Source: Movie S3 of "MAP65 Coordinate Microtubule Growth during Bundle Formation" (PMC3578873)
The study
The authors rebuild microtubule bundles from purified proteins, without cells, using bovine brain tubulin and the Arabidopsis cross-linkers MAP65-1 or MAP65-4. They film the bundles by TIRF microscopy and ask whether cross-linking affects microtubule dynamics.

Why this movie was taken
It shows the MAP65-4 condition. Short, stable, biotinylated seeds (red, Alexa 568 tubulin) are pre-bundled with MAP65, fixed to the coverslip, then given free tubulin, GTP and MAP65-4 at about 32°C. Green marks the non-seed signal; the caption does not say whether it is labelled tubulin or GFP-MAP65-4. Left panel: 0.1 µM MAP65-4; right panel: 0.5 µM. Each has its own 10 µm scale bar, and the bars differ in size. Each panel has its own clock, apparently min:s: both start at 00:05, but the left ends at 20:14 and the right at 24:50. The caption gives 0.2 fps.

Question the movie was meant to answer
How do the ends of bundles made with MAP65-4 behave over time, and does this look different at the two concentrations?

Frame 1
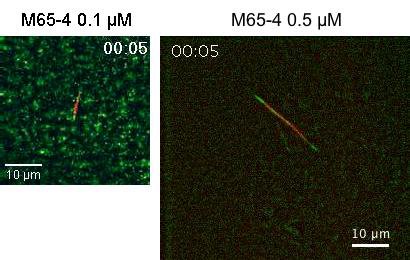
Each panel holds a minimal version of a plant microtubule bundle: stable seeds held side by side by MAP65-4, whose dimers bridge neighbouring microtubules, with free GTP-tubulin available to add at the ends. Microtubules normally alternate between growth and abrupt shrinkage (catastrophe) once the stabilising GTP cap is lost, and regrow if rescued. Plus ends grow faster and are more dynamic than minus ends. In a bundle, each microtubule could switch on its own, or the cross-linkers could hold shrinking ones in check so that the bundle end persists and lengthens. The experiment probes which happens, and whether more MAP65-4 shifts the balance.

At 0.1 µM, the bundle is little more than its seed, about 7 µm long, with at most short non-seed tips; the high background, probably unbound or surface-stuck labelled protein, could hide thin extensions. At 0.5 µM, the bundle is already about 22 µm long, with non-seed signal reaching roughly 3 µm past the seed at both ends. This fits elongation that began before filming. The same non-seed signal marks growing microtubules in the study's movie made without any MAP65, so it is most likely labelled tubulin here too. Because the seeds differ in length, the starting sizes say nothing yet about concentration, and neither polarity nor microtubule number can be read here.

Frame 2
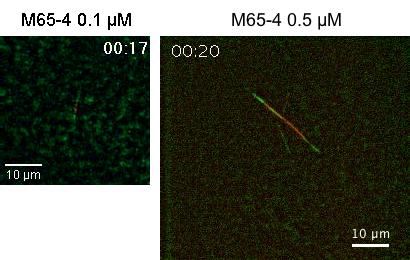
At 0.5 µM, the bundle is probably elongating from both ends. Its non-seed tips reach roughly half a micrometre farther on each side, taking the whole from about 22 to nearly 24 µm in 15 s. That would be about 2–3 µm/min per end, plausible for tubulin addition, but each step is close to what can be resolved, so one interval cannot establish a rate. Neither end shows a catastrophe. A faint filament without seed signal now stands out beside the bundle at an angle to it. It may be a separate microtubule not aligned by MAP65-4, and its hint in the earlier frame means it need not be new.

At 0.1 µM, seed and background dim together, which points to bleaching or a focus change rather than disassembly, as the seeds are stabilised. With less background, a thin non-seed extension is visible at one end, perhaps 1 µm longer than before, although haze could have hidden it earlier.

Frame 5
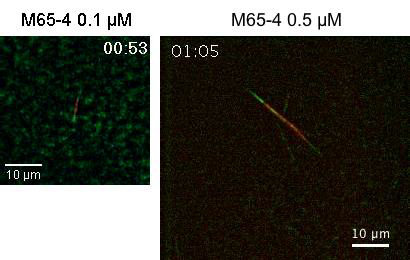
At 0.5 µM, the bundle keeps elongating at both ends, with no visible catastrophe. Its total length rises from about 24 to 26 µm in 45 s, roughly 1–2 µm/min per end, somewhat slower than the first short interval suggested. The gain accumulates outside the seed, so tubulin addition at the tips is the likeliest cause. Tips thinning as they lengthen could mean that fewer microtubules reach the front, but focus could also thin them. The faint side filament appears to extend away from the bundle too, and a second faint segment shows on the opposite side. Both lie at steep angles and have not been zippered into the bundle.

At 0.1 µM, the longer non-seed extension seems to lengthen until 00:41, then loses about 2 µm by 00:53. A 12-second retreat that fast fits catastrophe, although the tip is barely above background. The opposite extension persists. The seed is brighter again, so its earlier dimming was probably a focus change rather than bleaching.

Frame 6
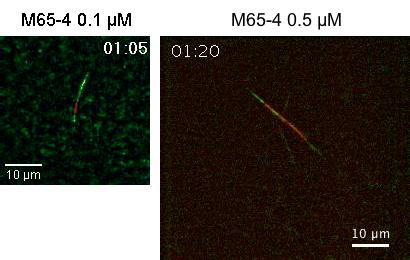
At 0.1 µM, a long non-seed extension on the bundle comes into view rather than polymerising from scratch. The end that seemed to have shrunk now reaches about 5 µm farther, roughly 8 µm beyond the visible seed, within 12 s. That is some 25 µm/min, far above usual tubulin addition rates of a few µm/min. Only the seeds are tethered, so the free polymer probably swung down into the thin TIRF layer. Its gentle curve and uneven brightness, strongest away from the seed, fit this, though capture of a preformed microtubule is possible. The catastrophe suggested at 00:53 is therefore doubtful: that tip may simply have left the illuminated layer. The opposite extension hardly changes. Less seed signal shows, but a stabilised seed is unlikely to have depolymerised.

At 0.5 µM, the bundle holds at about 25–26 µm, with both extensions retained. Its ends may have paused or grown too little to resolve, and the angled filaments remain unzippered.

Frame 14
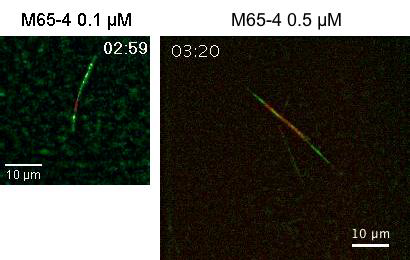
Microtubule growth now dominates at both MAP65-4 concentrations. At 0.1 µM, the long extension drops from about 8 to 4 µm past the seed within 12 s, then reaches about 9 µm by 01:42. The loss alone could be catastrophe, but recovery at over 10 µm/min exceeds normal assembly, supporting the earlier idea that loose polymer moves in and out of the TIRF layer. From 01:42 the whole bundle lengthens steadily, from about 18 to 21 µm, at 2–3 µm/min for both ends combined, as expected from tubulin addition.

At 0.5 µM, the bundle grows from about 25 to 30 µm in 2 min, so its earlier hold was at most a brief pause. One extension strengthens along its length, probably as lagging microtubules catch up. The angled filament also gains about 4 µm, so elongation does not require alignment in the bundle. No clear catastrophe occurs, but without an unbundled control in this interval this cannot be credited to cross-linking.

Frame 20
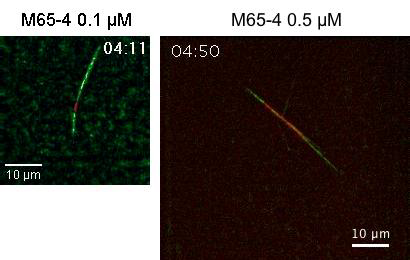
At 0.5 µM, an unbundled microtubule undergoes catastrophe while the bundle keeps growing. The angled filament lengthens until about 04:20, then retreats from its free tip toward the bundle: its outer several micrometres are gone by 04:35, and only a faint stub remains by 04:50. A loss of more than 10 µm in about 30 s matches rapid GDP-tubulin depolymerisation, and the inward order favours this over the filament leaving the TIRF layer. The angled segment on the opposite side persists and is lengthening.

The bundle meanwhile grows from about 30 to 34 µm, mostly at one end. At the other, a very faint tip creeps outward to about 4 µm beyond the stronger signal by 04:35 and is gone by 04:50, so a leading microtubule there probably also shrank, while its neighbours held the end. The difference is in extent: the lone filament is lost almost to its base, the bundle end only at its front. That fits cross-linking sustaining growth, but one lone microtubule is a weak control.

At 0.1 µM, the bundle lengthens from about 21 to 24–25 µm. The long extension gains roughly 3 µm/min and the short one much less. Plus-end growth could explain the asymmetry, but polarity is unmarked.

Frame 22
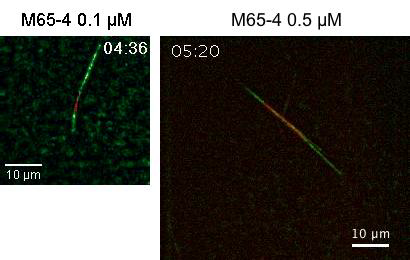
At 0.5 µM, the angled microtubule that began shrinking after 04:20 has now depolymerised back to the bundle: by 05:05 even its stub is gone, and nothing is visible along its former path at 05:20. The separate angled filament on the opposite side of the bundle is still there and is slowly lengthening, so its neighbour's loss is not simply fading signal. The catastrophe therefore ran all the way to the filament's base.

Tubulin addition meanwhile probably continues at both ends of the bundle, taking it from about 34 to 35 µm in 30 s, or 2–3 µm/min for the two ends combined. At the longer extension, a second thin strand now separates slightly from the main one and stops several micrometres behind the front. This supports the idea that individual microtubules end at different positions, with the leading ones setting the bundle's length.

At 0.1 µM, the long extension barely advances. It may have paused, although the clock could cover further growth. The short extension ends about 1 µm closer to the seed after 04:23, which could be slight shrinkage, but its faint tip has fluctuated this much before. Neither bundle shows a sustained retreat.

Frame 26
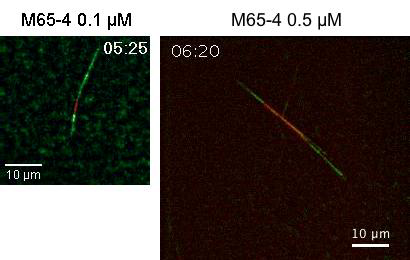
At 0.5 µM, the bundle keeps growing from both ends, from about 35 to 39–40 µm in one minute, or roughly 2 µm/min per end. One end's gain is carried by a faint leading tip, whereas much of the other end's gain appears only after 06:05, so the two ends probably elongate independently. On the longer extension, the separated strand now also reaches about 2 µm farther, as expected if a lagging microtubule is still polymerising without complete zippering. The two angled filaments show dynamic instability outside the bundle. The one lost after 04:20 stays absent until about 06:05, then returns as a stub of about 2 µm at its old origin, so it is probably regrowing from a surviving base. The one on the opposite side has grown steadily to about 12 µm, at roughly 2 µm/min, the same speed as the bundle ends.

At 0.1 µM, the long extension holds until 05:01, loses about 2 µm by 05:13, then regains about 1 µm. A brief catastrophe and rescue of the leading microtubules could do this, with the remaining ones preserving the bundle, but the outer part also dims, so the tip may have left the TIRF layer. The short extension gains up to 1 µm. Neither bundle collapses back to its seed.

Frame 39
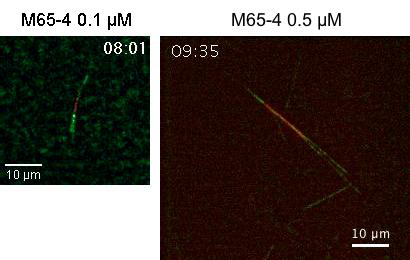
At 0.1 µM, the long extension loses more than half its length, but too abruptly for depolymerisation alone. It still reaches more than 15 µm past the seed at 06:13; 12 s later nothing is visible beyond the bare seed. That is over 75 µm/min, whereas single microtubules in the study's movie without MAP65 shrink at about 20–30 µm/min. About 5 µm reappears by 06:49, vanishes at 07:01, then returns at about 7 µm, with a dim base, and holds to 08:01. Loose polymer therefore probably lifted out of the TIRF layer while catastrophe shortened it. The outer part stays missing, which supports real loss, but whether shrinkage reached the seed cannot be told. The opposite extension persists at about 5 µm, so the ends behave independently.

At 0.5 µM, one end also retreats about 3 µm by 06:50, then stays nearly constant, while the other grows 5–6 µm over the interval, or 1.7 µm/min, its lagging strand following. The angled filament that had collapsed regrows to about 6 µm by 09:20 and is lost again by 09:35, so outside the bundle catastrophe again runs back to the base. By 09:05 another filament over 10 µm long appears near the growing end, too fast for assembly, so it probably landed preformed. It meets the bundle at a steep angle and has not zippered in.

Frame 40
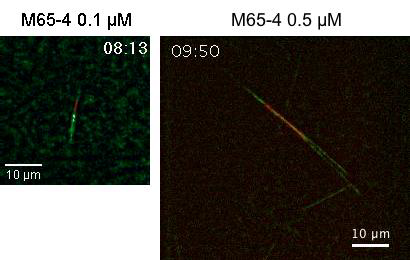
At 0.1 µM, the formerly long extension loses most of its visible polymer again, more likely by swinging out of the TIRF layer than by a fresh catastrophe. At 08:01 it still reaches about 6 µm past the seed; by 08:13 its stronger outer stretch is gone, leaving a very faint stub of perhaps 2–4 µm. That is fast enough for depolymerisation, but the base also shifts from leaning away to lying nearly along the seed axis, and this extension already vanished and came back within about 12 s around 07:01. Only continued absence would show true loss. The opposite extension is retained and its outer 2–3 µm strengthens, mostly where faint signal already lay, which again suggests independent ends.

At 0.5 µM, both bundle ends persist with at most about 1 µm of change. The landed filament still crosses steeply, without zippering.

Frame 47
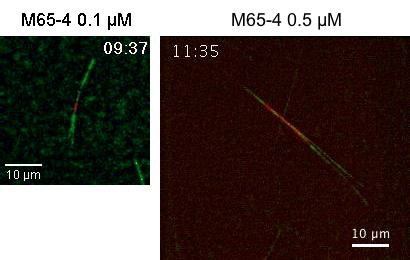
At 0.1 µM, the long extension returns too fast to have regrown from a stub, which shows that its disappearance at 08:13 was loose polymer swinging out of the TIRF layer. It reaches about 3–4 µm past the seed at 08:25 but 9 µm by 08:37, or over 25 µm/min. It then gains about 3 µm by 09:37, a rate typical of tubulin addition, so this end is growing steadily after the larger loss that began at 06:13. The opposite extension changes by at most about 1 µm. A separate filament, over 6 µm long, appears within 12 s and probably landed preformed.

At 0.5 µM, the landed filament shortens from its free end, from about 14 to 9 µm in 15 s, and is gone by 10:20. This inward order fits catastrophe, though detachment could have finished it. The bundle end beside it instead advances about 3 µm, near 1.8 µm/min, with lagging strands following; the other end holds. This again fits bundle ends persisting while an unaligned microtubule is lost, but it remains an anecdotal comparison.

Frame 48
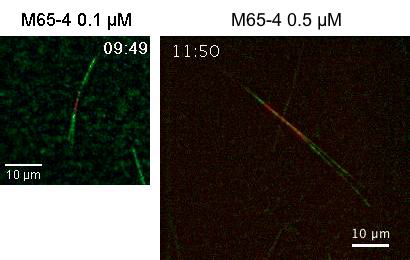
Bundle ends at both MAP65-4 concentrations persist through this short interval. At 0.1 µM, both extensions stay within about 0.5 µm of their previous lengths, so growth has either paused or added too little to resolve in 12 s. The long extension keeps its recovered polymer, which supports its earlier disappearance being movement out of the TIRF layer. The separate filament now reaches over 3 µm farther along its own axis. At about 17 µm/min, that is too fast for tubulin addition, so more of a preformed microtubule has probably settled onto the surface or slid into view.

At 0.5 µM, the leading strand advances perhaps 0.5–0.7 µm, compatible with continued assembly near 2–3 µm/min. A lagging strand beside it loses its faint outer 2–3 µm, possibly a single-microtubule catastrophe that leaves the bundle front intact, but loss of focus could look the same. The angled filament shows about 5 µm more length, also too fast for growth and so probably better visibility.

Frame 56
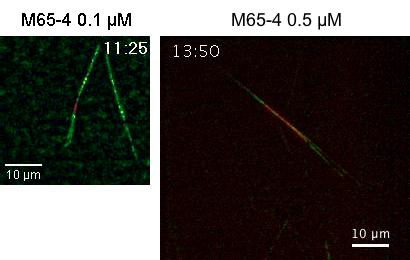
At 0.1 µM, the bundle is probably adding tubulin at its long extension, which gains about 3.5 µm in 96 s, or 2.2 µm/min. The shorter extension gains about 1 µm at most. The separate filament is sliding rather than growing: once both its ends are in view, they advance the same way at roughly 10 µm/min, its length stays near 28–30 µm, and bright spots travel with it. Treadmilling would leave internal marks in place, and no motor was described, so flow or drift probably carries it; this refines the earlier "settled or slid" reading. It now nears the bundle tip but has not zippered.

At 0.5 µM, the growing end now shortens. It ends about 4 µm nearer the seed by 12:05, partly because its outer strand shifts sideways, regains about 2 µm by 12:50, then loses about 6 µm of its clearer signal by 13:35. Outer microtubules probably underwent catastrophe, although a faint trace ahead suggests that some persist or lie out of focus. The opposite end appears to lengthen by a few micrometres, so higher MAP65-4 does not prevent partial shrinkage.

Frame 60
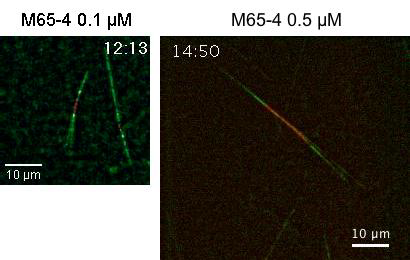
At 0.1 µM, the long extension probably undergoes catastrophe and then pauses. It reaches about 16 µm past the seed until 11:37, loses roughly 5–6 µm by 11:49 and 2 µm more by 12:01, then holds near 8 µm. That speed fits depolymerisation, and the remaining stretch staying in focus favours real loss, although the outer polymer lifting out of the TIRF layer is still possible. Stopping short of the seed suggests rescue or longer-lived neighbours. The opposite extension stays near 9 µm but splays slightly, as expected if several microtubules are loosely cross-linked there.

The separate filament first slides about 4 µm farther forward by 11:37, then back by a similar distance by 12:13, and never zippers. This reversal weakens steady flow as an explanation and suggests a loosely held polymer moving passively. Its short seed-labelled segment suggests that it grew from a detached seed.

At 0.5 µM, both bundle ends persist with little resolvable net change. The faint strand ahead of the shortened front remains, supporting partial rather than complete loss at 13:35.

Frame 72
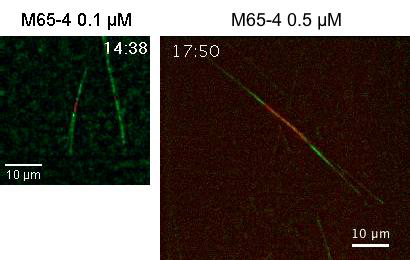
At 0.5 µM, the bundle recovers from its earlier partial shortening by renewed assembly. The shortened end's leading strand advances about 7 µm in 3 min, or 2.4 µm/min, with a lagging strand gaining about 5 µm. The two still splay apart at the front, so MAP65-4 does not hold them together along their whole length. The opposite end gains about 3 µm. Of two separate filaments nearby, one lengthens about 5 µm, while the other shortens and disappears between 15:50 and 16:50, probably by catastrophe, although detachment is possible.

At 0.1 µM, the formerly long extension regrows at about 2.4 µm/min until 14:13, consistent with rescue after its earlier loss. It then retreats about 4 µm within 25 s and dims, suggesting another catastrophe or the tip lifting from the TIRF layer. The opposite extension gains about 2 µm by 13:25, holds, and looks less splayed. The sliding filament reverses again, its seed moving about 8 µm but its tip only 5 µm, so that tip has probably also grown.

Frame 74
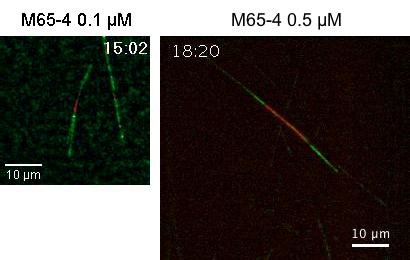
At 0.5 µM, the lagging strand at the growing end probably undergoes catastrophe while a longer microtubule beside it persists. Its tip moves inward by about 5 µm by 18:05 and nearly 4 µm more by 18:20, some 17 µm/min. The stepwise retreat fits GDP-tubulin depolymerisation better than a strand lifting away. The splayed strand may have lacked cross-links along its outer stretch, so nothing there would restrain shrinkage; a stronger stretch about 11 µm beyond the seed remains. The leading strand stays faintly traceable and may gain about 1 µm. Neighbours therefore switch independently, and the bundle keeps its overall length because one microtubule survives. The opposite end holds.

At 0.1 µM, the formerly long extension brightens and bends sideways, showing that its free part is loose. It recovers only about 1 µm, so the 4 µm loss before 14:38 was probably real shrinkage that has stopped, perhaps by rescue. The opposite extension holds, and the sliding filament shifts about 1 µm without zippering.

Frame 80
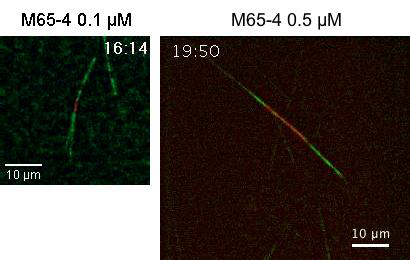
At 0.5 µM, the long leading microtubule that had set the reach of the growing end disappears, so its support of bundle length was temporary. Its faint outer 15 µm is almost entirely gone between 18:20 and 18:35. Roughly 60 µm/min is fast even for depolymerisation, so catastrophe may have combined with lifting out of the TIRF layer or lost signal. It does not return by 19:50. The stronger stretch beside it survives and gains about 2–2.5 µm, a rate typical of tubulin addition, while the opposite end holds.

At 0.1 µM, the separate filament probably undergoes catastrophe. It first slides about 4 µm farther with its seed, in the same direction as during its last long slide, but between 15:50 and 16:02 its tip retreats about 8 µm while the seed moves under 1 µm, so sliding cannot explain the loss. It then pauses with a few micrometres left beyond the seed. The nearby bundle instead extends its formerly shortened end by about 2 µm, supporting rescue there; its opposite end persists. The contrast fits protection by bundling, but bundle ends also shortened earlier.

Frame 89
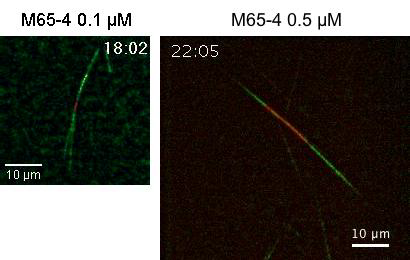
At 0.5 µM, the bundle's two ends now behave oppositely. The end that had been holding keeps its long, faint outer stretch until about 21:05, then retreats by 7–8 µm or more by 22:05, reaching over 10 µm/min at its fastest; its tip had run under the clock, so both its earlier hold and the full loss are uncertain. This inward order suggests catastrophe of the few leading microtubules. The rest of that extension survives about 10 µm past the seed, and its stronger part reaches farther out than before, so lagging microtubules may have grown meanwhile. The other end regrows 4–5 µm at about 2 µm/min, confirming that its polymer remained able to assemble after losing its leader. An angled filament beside the bundle, on the path of the one that collapsed earlier, is also growing at about 2 µm/min.

At 0.1 µM, each bundle end gains 2–3 µm without clear shrinkage. The shorter extension again splays into two strands, so cross-linking there is incomplete. The separate filament's tip pulls back about 5 µm between 17:38 and 18:02, but its seed leaves its former position too, so this is probably sliding rather than another catastrophe.

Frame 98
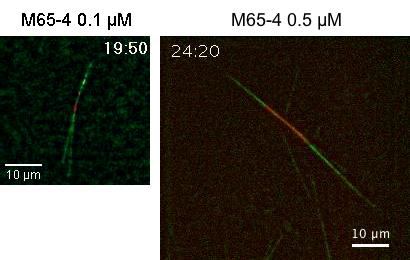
At 0.1 µM, the bundle's curved extension probably goes through catastrophe, rescue and regrowth. It loses about 7 µm within 12 s of 18:02, some 35 µm/min, close to the fastest shrinkage of single microtubules in the study's movie without MAP65. It stops about 9 µm past the seed, holds for about half a minute, then regains about 3 µm by 19:50 at roughly 2–3 µm/min. The remaining stretch stays bright throughout, so fast loss followed by steady assembly fits dynamic instability better than polymer swinging out of the TIRF layer. The two splayed strands at the other end each gain up to about 2 µm, so shrinkage at one end does not spread to the other. The separate filament withdraws from view; without its seed, sliding and depolymerisation cannot be told apart.

At 0.5 µM, the bundle lengthens from about 45 to 54 µm. The end that lost its leader adds about 6 µm at 2–3 µm/min, while the recently shortened end regains nearly 3 µm, suggesting rescue there. The growing front is faint, so probably few microtubules reach it. Nearby angled filaments are traceable farther but remain unzippered.

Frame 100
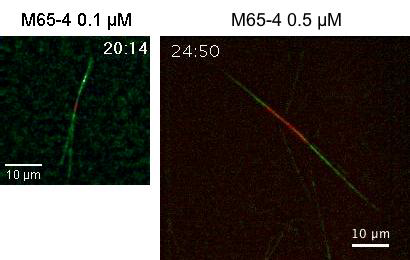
Both MAP65-4 bundles end the movie persisting, and the 0.1 µM one is clearly still assembling. There the curved extension gains about 1–1.5 µm in 24 s, continuing its regrowth and supporting rescue after the loss just after 18:02. The two splayed strands at the other end hold within about 0.5 µM-scale noise, that is, about 0.5 µm. At 0.5 µM, the end that lost its leader advances at most about 1 µm and the opposite end changes by less than 1 µm, too little to separate slow growth from a pause. The longer trace of an angled filament probably reflects the darker background.

Over the movie the bundles reach about 33 and 56 µm, an average net gain of 1.2–1.4 µm/min from the first frames. The 0.1 µM value is probably inflated, because much of its long extension came into view, rather than grew, around 01:05. Both bundles shortened at times, and one end of the 0.1 µM bundle briefly showed only bare seed, but every end returned, probably because surviving neighbours or rescue preserved it. Beside the 0.5 µM bundle, an angled microtubule instead shrank back to its base at least twice. One bundle per concentration cannot establish a dose effect or show that cross-linking itself suppresses catastrophe.

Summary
MAP65-4 bridges neighbouring microtubules, while each microtubule can still add tubulin, lose its GTP cap and shrink, or be rescued. Both bundles lengthened beyond their stable seeds, usually at about 2–3 µm/min at an actively growing end.

At 0.1 µM, the bundle grew from about 7 µm (18 µm by 01:42, once its loose extension was in view) to 33 µm by 20:14. That extension probably shortened between 06:13 and 07:13, at 11:37–12:01, after 14:13 and just after 18:02, later growing again each time. Some disappearances, as at 06:25, 07:01 and 08:13, were too fast or too brief for depolymerisation alone, so loose polymer probably left the TIRF layer. The opposite extension mostly persisted or grew.

At 0.5 µM, the bundle grew from about 22 µm to 56 µm by 24:50. Its ends shortened partially near 04:50, 06:50, 12:05–13:35 and 21:05–22:05, and one lost its faint leading microtubule at 18:35. Lagging strands survived and growth resumed. Bundle length thus probably reflects several microtubules switching individually, with survivors preserving each end.

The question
Partly answered. At both concentrations, ends grow persistently with partial retreats. Growth shows between 00:05 and 04:11 (left) or 04:50 (right). Retreat shows at 06:25, 11:49 and 18:14 (left) and at 13:35, 18:20 and 22:05 (right); recovery shows by 20:14 and 24:50. The 0.5 µM bundle never shrinks to its seed. One end of the 0.1 µM bundle shows bare seed at 06:25 and 07:01, but whether it depolymerised that far cannot be told.

Single microtubules behave differently. An angled filament beside the 0.5 µM bundle grew to about 18 µm by 04:20, was gone by 05:05, regrew from about 06:05 and was lost again by 09:35, while the bundle ends survived. In the study's movie without MAP65, single microtubules likewise repeatedly shrink back to their seeds, at about 20–30 µm/min. This fits earlier work in which MAP65-4 raised rescue and lowered catastrophe without changing growth or shortening rates [PMC4141329]. Survival by neighbours alone could look similar, so this movie does not prove it. Average net gains are 0.8–1.3 µm/min (left, depending on the starting frame) and 1.4 µm/min (right). With one bundle each and unknown microtubule number, no dose effect can be claimed.

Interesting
1. Both ends of the 0.5 µM bundle sometimes grow near 2 µm/min. Plus ends could face both ways, as expected if MAP65-4 favours antiparallel pairing, a preference reported for plant MAP65s [PMC9643714]. Confidence is low, because minus ends also grow. Polarity-marked seeds or EB1 comets would test it.

2. Strands splay apart (right, 11:35 and 17:50; left, 20:14), and a lagging strand shrinks beside a survivor at 18:20. Cross-links may be too sparse near growing tips to coordinate neighbours. Splaying is clear; its cause is uncertain. Imaging MAP65-4 and tubulin in separate channels would show whether shrinkage stops where cross-linker begins.

3. The 0.1 µM extension curves and swings, while the 0.5 µM bundle stays nearly straight. More cross-linker or more microtubules could stiffen it, but longer seeds or denser tethering could too. Confidence is low. Measuring thermal bending at known microtubule number, free length and MAP65-4 dose would separate these.

